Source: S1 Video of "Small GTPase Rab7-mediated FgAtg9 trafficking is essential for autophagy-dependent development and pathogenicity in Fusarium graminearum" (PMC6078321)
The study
The authors identify the fungus's Atg9 homologue, FgAtg9, a membrane protein of the autophagy machinery. They use live imaging, gene deletion and biochemistry to ask where it is in the cell, how it behaves, and what it does in autophagy, growth and plant infection.

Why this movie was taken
It is the basic description of FgAtg9 in living mycelium in nutrient-rich medium (CM), the reference for similar movies made under nitrogen starvation or in a mutant strain. The strain is wild type (PH-1) expressing FgAtg9 with GFP fused to its N-terminus, driven by the ToxA promoter. Green is GFP-FgAtg9; the grey background appears to be a transmitted-light image, though the paper does not say so. Single panel, laser scanning confocal microscope. The printed clock runs from 0.183 to 57.425 s over 29 frames, about 2 s apart. Scale bar 10 µm.

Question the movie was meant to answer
How is GFP-FgAtg9 distributed in the hypha, and does that distribution change over about a minute?

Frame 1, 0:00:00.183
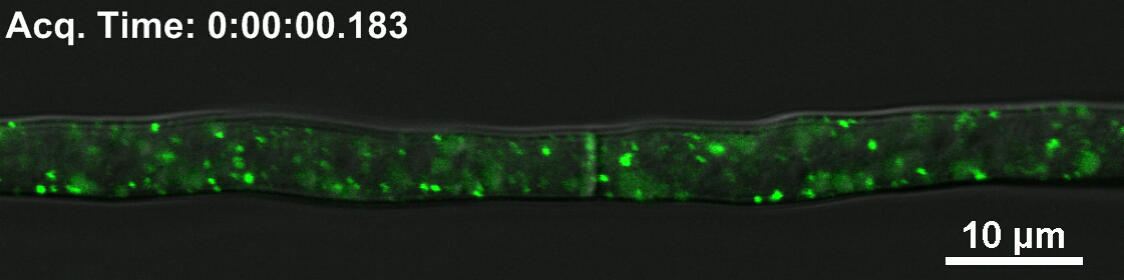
The system is a vegetative hypha of *Fusarium graminearum*: walled compartments 5–6 µm wide, divided by septa whose central pore normally lets cytoplasm pass. Two neighbouring compartments meet here at one septum. In yeast and animal cells, Atg9 spans the membrane of small Golgi-derived vesicles, some of which help seed the autophagosome membrane, and it works as a lipid scramblase as that membrane expands. Atg9 is thought to return largely to the cytoplasm afterwards (PMC11572220), so most of it sits in a mobile pool. The movie asks whether FgAtg9 has such a pool in well-fed mycelium, where autophagy should be only basal, and whether it moves within a minute.

At the start, GFP-FgAtg9 is split among some 80–100 resolvable puncta in both compartments, many near the cell cortex, so it is neither confined to one site nor evenly dissolved in cytosol. The brightest spots, over half a micrometre wide, are probably vesicle clusters or larger compartments, since a single Atg9 vesicle is far smaller. Hazier patches could be out-of-focus puncta, vacuoles or other membranes. Signal along the septum suggests some protein at the cross-wall membrane, though wall autofluorescence is possible. The ToxA promoter may raise protein levels above native. One frame cannot reveal movement or autophagosome formation.

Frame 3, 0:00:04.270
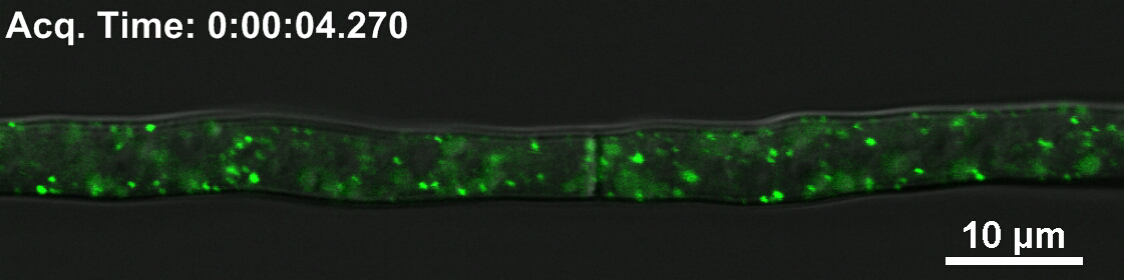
Part of the FgAtg9 pool is already mobile in this well-fed hypha, while other puncta barely move. Just beyond the septum, what looks like one large bright punctum shifts about 3.5 µm toward the cross-wall within 2 s, then moves back and across the compartment by about 2.5 µm. With 2 s sampling its identity is likely, not certain. If it is the same body, it travels at about 1.2–1.7 µm/s, with a reversal. A neighbour nearer the septum drifts about 1 µm over the whole interval, and several cortical puncta hold their places, so bulk cytoplasmic flow cannot explain the motion. Cytoskeletal transport is likely. Early endosomes of other filamentous fungi run both ways along microtubules (PMC4148197), but in this study's companion movies FgAtg9 bodies nearly freeze after latrunculin A, which disrupts actin, and are only partly slowed by nocodazole, which disrupts microtubules. With one hypha each, that points to actin as well as microtubules. The static puncta are perhaps tethered or docked.

Many small puncta cannot be matched between frames, through movement or leaving the focal plane. The hazy patch beside the septum persists, favouring a larger, slower compartment, perhaps vacuolar, over blurred mobile vesicles. No punctum is seen crossing the septum.

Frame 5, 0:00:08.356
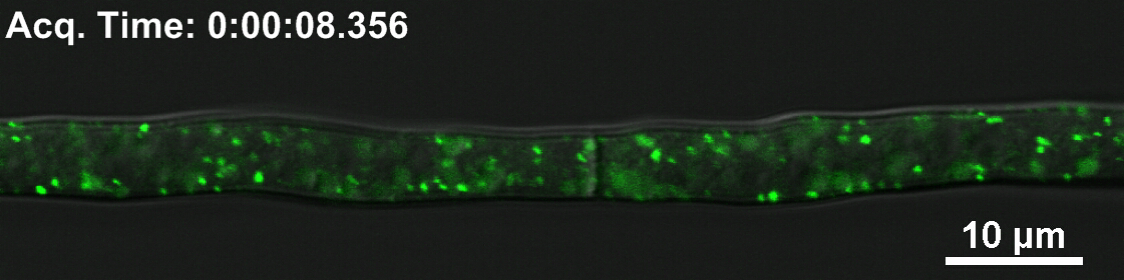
FgAtg9 carriers can apparently switch between pausing and moving, so the slow and mobile pools are probably not fixed classes. The bright punctum just beyond the septum, previously a slow drifter, holds within about 0.1 µm for 2 s, then moves about 1.3 µm away from the cross-wall in the next 2 s. A hazier cluster beside it probably shifts the same way, by rather more, about 1.8 µm. They may share a track, or local cytoplasmic movement may carry both. The broad hazy patch next to the septum and nearby cortical puncta stay put, which again argues against bulk flow.

The fast body followed earlier is no longer at its last position and cannot be matched with confidence; it may have moved on, left the focal plane or broken up. Several cortical puncta in both compartments persist almost unmoved, consistent with docking, although their binding partner is unknown. Overall, FgAtg9 remains dispersed and punctate: individual carriers rearrange without net accumulation at one site.

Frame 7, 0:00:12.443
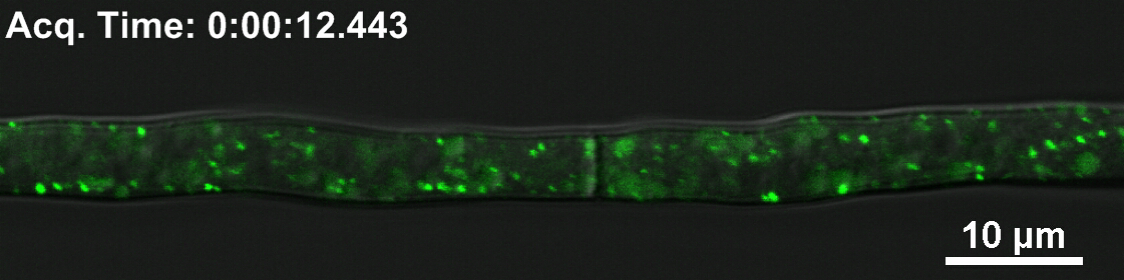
FgAtg9-bearing bodies now appear to change form or disperse as well as move. The bright punctum just beyond the septum becomes a streak nearly 2 µm long, parallel to the hyphal axis, and 2 s later neither it nor the hazier cluster beside it is left in place. A clustered carrier may have separated into smaller ones or been drawn out along a track, but movement during the laser scan could also make the streak, and departure from the focal plane explains the loss equally well. A broad, faint body now lies about 2.5 µm nearer the septum, so the cluster may simply have travelled back and blurred. Before vanishing, the cluster moved about 0.9 µm away from the septum while the punctum's centre barely shifted, so the two are not rigidly linked.

Meanwhile, several cortical puncta in both compartments have stayed in place, supporting tethering. A rounded hazy body farther from the septum is also stationary, probably a larger organelle, perhaps vacuolar. The pool therefore remains dispersed despite local turnover of positions, with no visible septal crossing.

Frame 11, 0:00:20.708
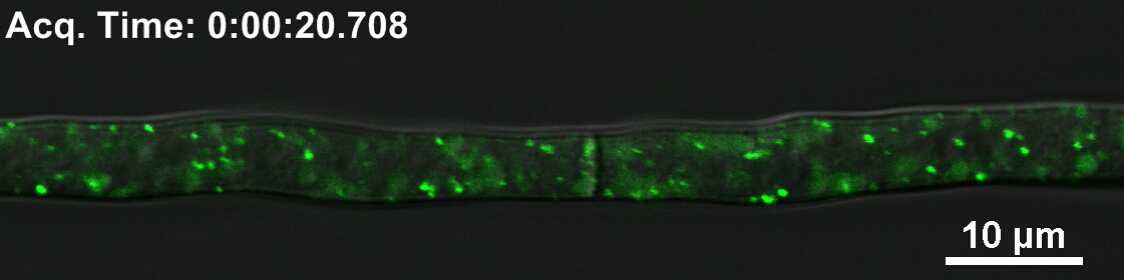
FgAtg9-bearing bodies seem to gather and separate at particular cortical sites rather than dock there permanently. About 13 µm past the septum, a tight cortical pair separates to about 1.2 µm, touches again within 2 s, then resolves into three bodies by the end. Transient tethering of separate carriers could do this; fusion and fission are possible, but below this resolution. Another bright cortical punctum farther along dims after about 14 s but stays in place, while others in both compartments barely move, so residence times appear to vary.

Mid-compartment, a large bright body moves less than 0.5 µm in 2 s and is then gone. A similar one appears about 4 µm farther from the septum and 2 s later lies about 1 µm back, drawn into a streak. If it is the same body, it moved at about 2 µm/s and reversed, fitting motor-driven runs between pauses. The match is uncertain.

The hazy patch by the septum keeps nearly the same brightness and place throughout, as does the rounded body farther away. Both outlast the puncta around them, which favours larger, slow compartments, perhaps vacuoles. FgAtg9 overall stays dispersed, with no visible septal crossing.

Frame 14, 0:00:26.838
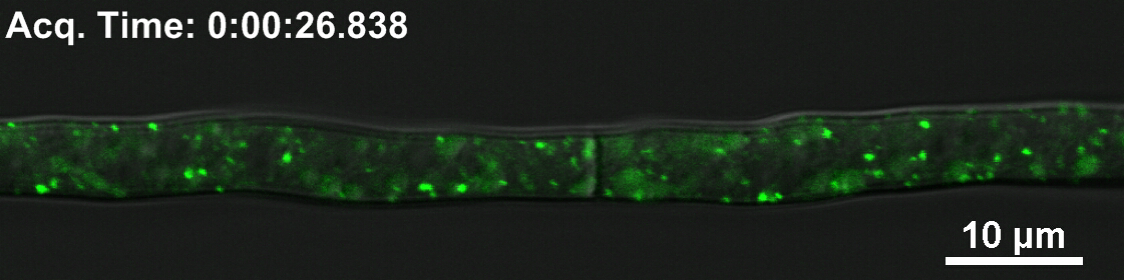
FgAtg9-bearing bodies keep exchanging partners at the same cortical site about 13 µm past the septum, which supports transient tethering. Its three bodies spread into five over about 3 µm within 4 s; 2 s later only a compact group, just over 1 µm between its outer members, remains. The outermost body either rejoined it or left the focal plane, and fusion or fission still cannot be resolved.

A slower kind of motion is also visible. In the other compartment, one punctum about 21 µm from the septum creeps 1.6 µm away in 6 s, always in the same direction and at about 0.3 µm/s. That suggests directed but slow or frequently interrupted transport, or drag by a moving organelle. Two cortical bodies between it and the septum barely shift, so compartment-wide flow is unlikely.

The haze beside the septum persists at the same brightness, as a larger compartment would. Overall, FgAtg9 remains dispersed.

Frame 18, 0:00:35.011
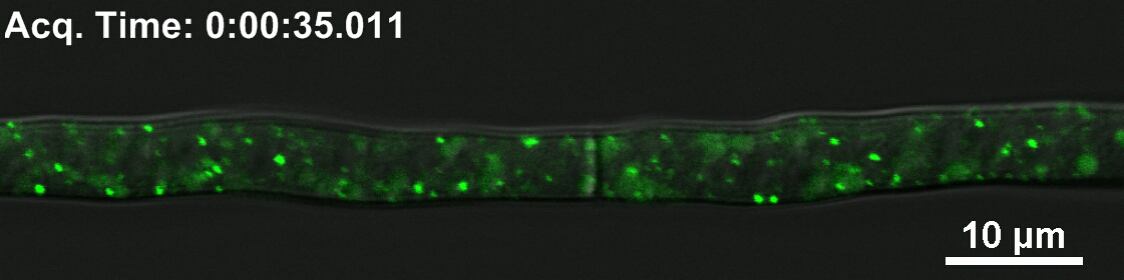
FgAtg9-bearing bodies gather and reorganise close to the septum without visibly crossing it. In the first compartment, a bright cortical punctum about 4 µm from the cross-wall is joined by neighbours. Within 4 s the cluster lies about 1 µm nearer the septum, tightens into an oblique streak, then is probably the compact body seen some 1.6 µm back along the cortex. If so, it reversed direction, as motor-driven cargo can; clustering or fusion cannot be told apart.

Across the septum, a bright body appears at the edge of the haze and stays within about 0.4 µm for 6 s, suggesting capture there. In yeast, autophagosome assembly sites lie beside the vacuole, but no marker identifies this site.

The exchanging cortical group, about 12.5–13 µm past the septum, goes from three resolved bodies to two, about 1.1 µm apart. The slow creeper now mostly dithers, with about 0.5 µm net movement, favouring interrupted transport over steady drag. FgAtg9 remains dispersed.

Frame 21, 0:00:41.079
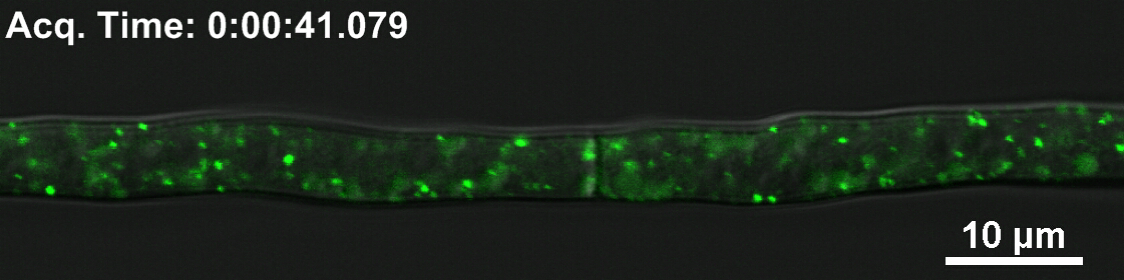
Pausing carriers of FgAtg9 can start directed runs, and this interval gives the clearest example so far. In the first compartment, about 39 µm from the septum, one bright body holds still for 2 s. What is probably the same body then travels roughly 2.4 µm and 1.9 µm in successive intervals, along nearly one line obliquely across the hypha toward the septum. About 1 µm/s on a straight path fits motor transport, though the motor and track are unmarked.

A body also arrives at the septum. On its first-compartment face, close to mid-width, a spot appears at 39 s and is brighter at 41 s, clearly above the usual septal band; where it came from is not seen. The slow creeper drifts about 0.7 µm back toward the septum, which weakens the idea of one-way drag.

Gathering also occurs at a second cortical site, about 28 µm past the septum, where one body becomes a pair and then a compact cluster. The pair near 12.5 µm stays put, so exchange there is intermittent. The body held beside the septal haze dims at 41 s but is still in place. FgAtg9 remains dispersed, with no visible septal crossing.

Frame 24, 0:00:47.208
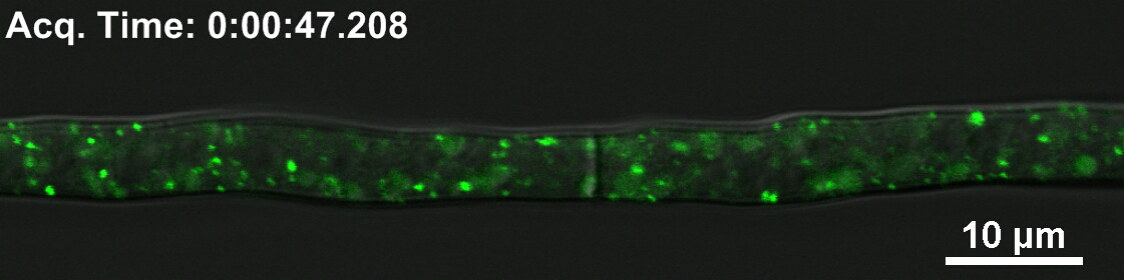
FgAtg9-bearing bodies keep shuttling and gathering at the cortex without a lasting direction. In the first compartment, the bright cortical body near the cross-wall moves about 1 µm away from it in 2 s, reverses, and then advances about 1.5 µm per interval, ending as a streak about 3.5 µm from the septum. Reversal along one path at 0.6–0.8 µm/s fits motor-driven transport. The streak could be several carriers separating, or motion during the scan. The carrier that made the straight run earlier has probably turned too, ending about 1.6 µm back from the septum.

The bright FgAtg9 body on the septum's first-compartment face is gone by 45 s, while a fainter septal band remains. Some of the septal signal is therefore transient bodies, not just fixed membrane protein or wall autofluorescence.

Across the septum, the body beside the haze varies in brightness but stays within about 0.7 µm, consistent with loose tethering and small focal shifts. The pair near 12.5 µm closes from about 1 to 0.5 µm, and the cluster near 28 µm stays compact. Close association is clear; fusion is not. FgAtg9 remains dispersed.

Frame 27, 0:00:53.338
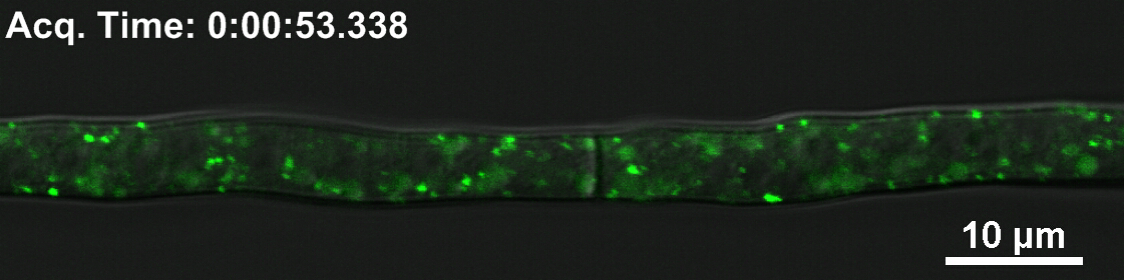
FgAtg9-bearing bodies can reach the septum without accumulating there. In the first compartment, the cortical body followed earlier probably advances about 1.3 µm and then 2 µm in successive intervals, reaching the septal face at 51 s. By 53 s only the faint band remains. A dim streak now about 2 µm back may be its return. A broad, faint body also appears about 2.4 µm beyond the cross-wall; its blurred look suggests arrival from another focal plane, but passage through the pore within 2 s cannot be excluded. This supports transient visitors as part of the septal signal.

Cortical gathering sites now diverge. The pair near 12.5–13 µm past the septum becomes one compact body for the last 2 s, through tight clustering or fusion. The cluster near 28 µm shrinks, consistent with members leaving, though defocus is possible. In the first compartment, about 37 µm from the septum, probably the carrier that made the straight run elongates and then resolves into two bodies about 1 µm apart, which shift together; separation, arrival of a second body and fission all fit.

The body beside the septal haze stays within about 0.4 µm for all 6 s, consistent with tethering. FgAtg9 remains dispersed.

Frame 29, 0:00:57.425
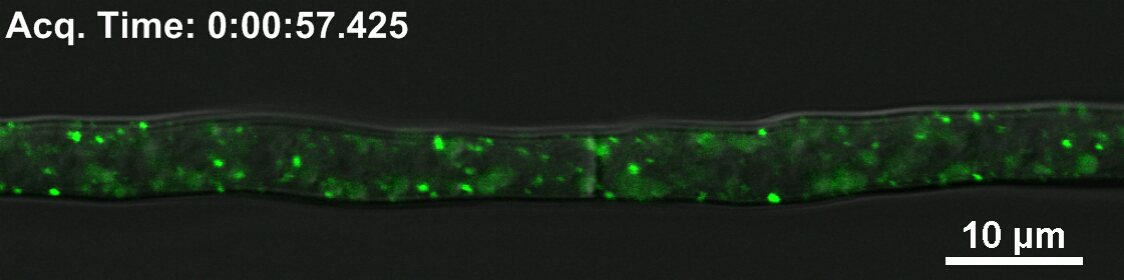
FgAtg9 ends the minute as it began: dispersed among carriers that keep moving, pausing and regrouping, with no net redistribution along the hypha. Beside the septum, in the second compartment, the faint body seen 4 s ago brightens and then probably moves about 1.5 µm in the last 2 s to abut the cross-wall. It lies about 1 µm off the midline, where the pore would be expected, and nothing is seen crossing, so this looks like another septal visit, now on the opposite face.

In the first compartment, a cortical body probably travels about 2 µm away from the septum in the last 2 s, to the place of a fainter, stationary body, where only one bright spot remains. Motor transport followed by close association would fit. The pair near 37 µm widens from about 1.2 to 1.7 µm, so its members are separable and not rigidly joined.

Other bodies stay put: the compact one near 13 µm and the one beside the septal haze hold within about 0.3 µm, consistent with tethering. The rounded body near 36 µm also persists, favouring a larger organelle. Constant exchange within a stable overall pattern fits a basal, recycling pool, though no autophagosome marker tests that here.

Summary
In this well-fed *Fusarium* hypha, FgAtg9 is carried on many separate bodies, in both compartments beside a septum, and they keep changing places while the overall pattern holds. At 0.2 s the puncta are dispersed, many at the cortex, among hazier patches that persist all minute. By 4 s one body has probably moved about 3.5 µm in 2 s and then reversed, while cortical neighbours stay put, which argues against bulk flow. Between 35 and 41 s another body pauses, then runs almost straight at about 1 µm/s, as motor-driven cargo would, before probably turning back. Carriers gather and separate at cortical sites, notably one about 12.5–13 µm past the septum, where three bodies become five, then a compact group (21–27 s), a pair (33–49 s) and one body (51–57 s). Bodies sit at the septum near 39–43, 51 and 57 s, with no visible crossing. In yeast, a mobile Atg9 pool supplies autophagosome formation; here, a basal, recycling pool is plausible but untested.

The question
GFP-FgAtg9 is mainly punctate and dispersed through both compartments, with many bodies at the cortex, some hazier signal in larger structures and a faint septal band. Individual positions change within seconds: only about 45% of bright puncta have a punctum within 0.3 µm of their position 2 s later and about 19% after 28 s, against 6% by chance. The number in each compartment stays steady. The movie answers the descriptive question clearly for this hypha: 0.2, 26.8 and 57.4 s show the same dispersed pattern, while the frames up to 4.3 s and from 35 to 41 s show movement. Speeds, tracks and fusion or fission are only partly answered, because 2 s sampling in one plane leaves matches uncertain. In the companion movies, motion continues with DMSO, almost stops with latrunculin A and is partly reduced by nocodazole; with one hypha each, this suggests that actin matters at least as much as microtubules. ToxA-driven expression may alter abundance, and no marker identifies the carriers or autophagosomes.

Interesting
1. A cortical site about 12.5–13 µm past the septum holds FgAtg9 bodies throughout while their number changes. It could be a tethering or sorting site, perhaps endosomal. I am confident of its persistence, not its identity. Faster three-dimensional imaging with endosomal, ER exit site and Atg8 markers would test this.

2. FgAtg9 bodies appear to visit both septal faces, and a faint band remains on the first-compartment face. Actin at the septum or septum-associated microtubules could deliver them, and the pore could restrict passage. Visits are moderately likely; a barrier is speculative, since a crossing between frames could be missed. Photoconverting FgAtg9 in one compartment, filming septa after latrunculin A or nocodazole, and imaging an untagged strain for wall autofluorescence would separate these.

3. A rounded, hazy body about 36 µm past the septum, 1.5 µm wide, moves less than about 0.3 µm all minute. It could be a vacuole receiving FgAtg9 through basal turnover, or an effect of high expression or autofluorescence. The companion nitrogen-starvation movie shows larger round bodies filled with GFP signal, which fits vacuoles, where starved *F. graminearum* also accumulates GFP-FgAtg8 (PMC4674805). I am fairly sure it is a larger organelle and think a vacuole likely. A vacuolar dye, native-promoter tagging and an *atg8* deletion would test this.

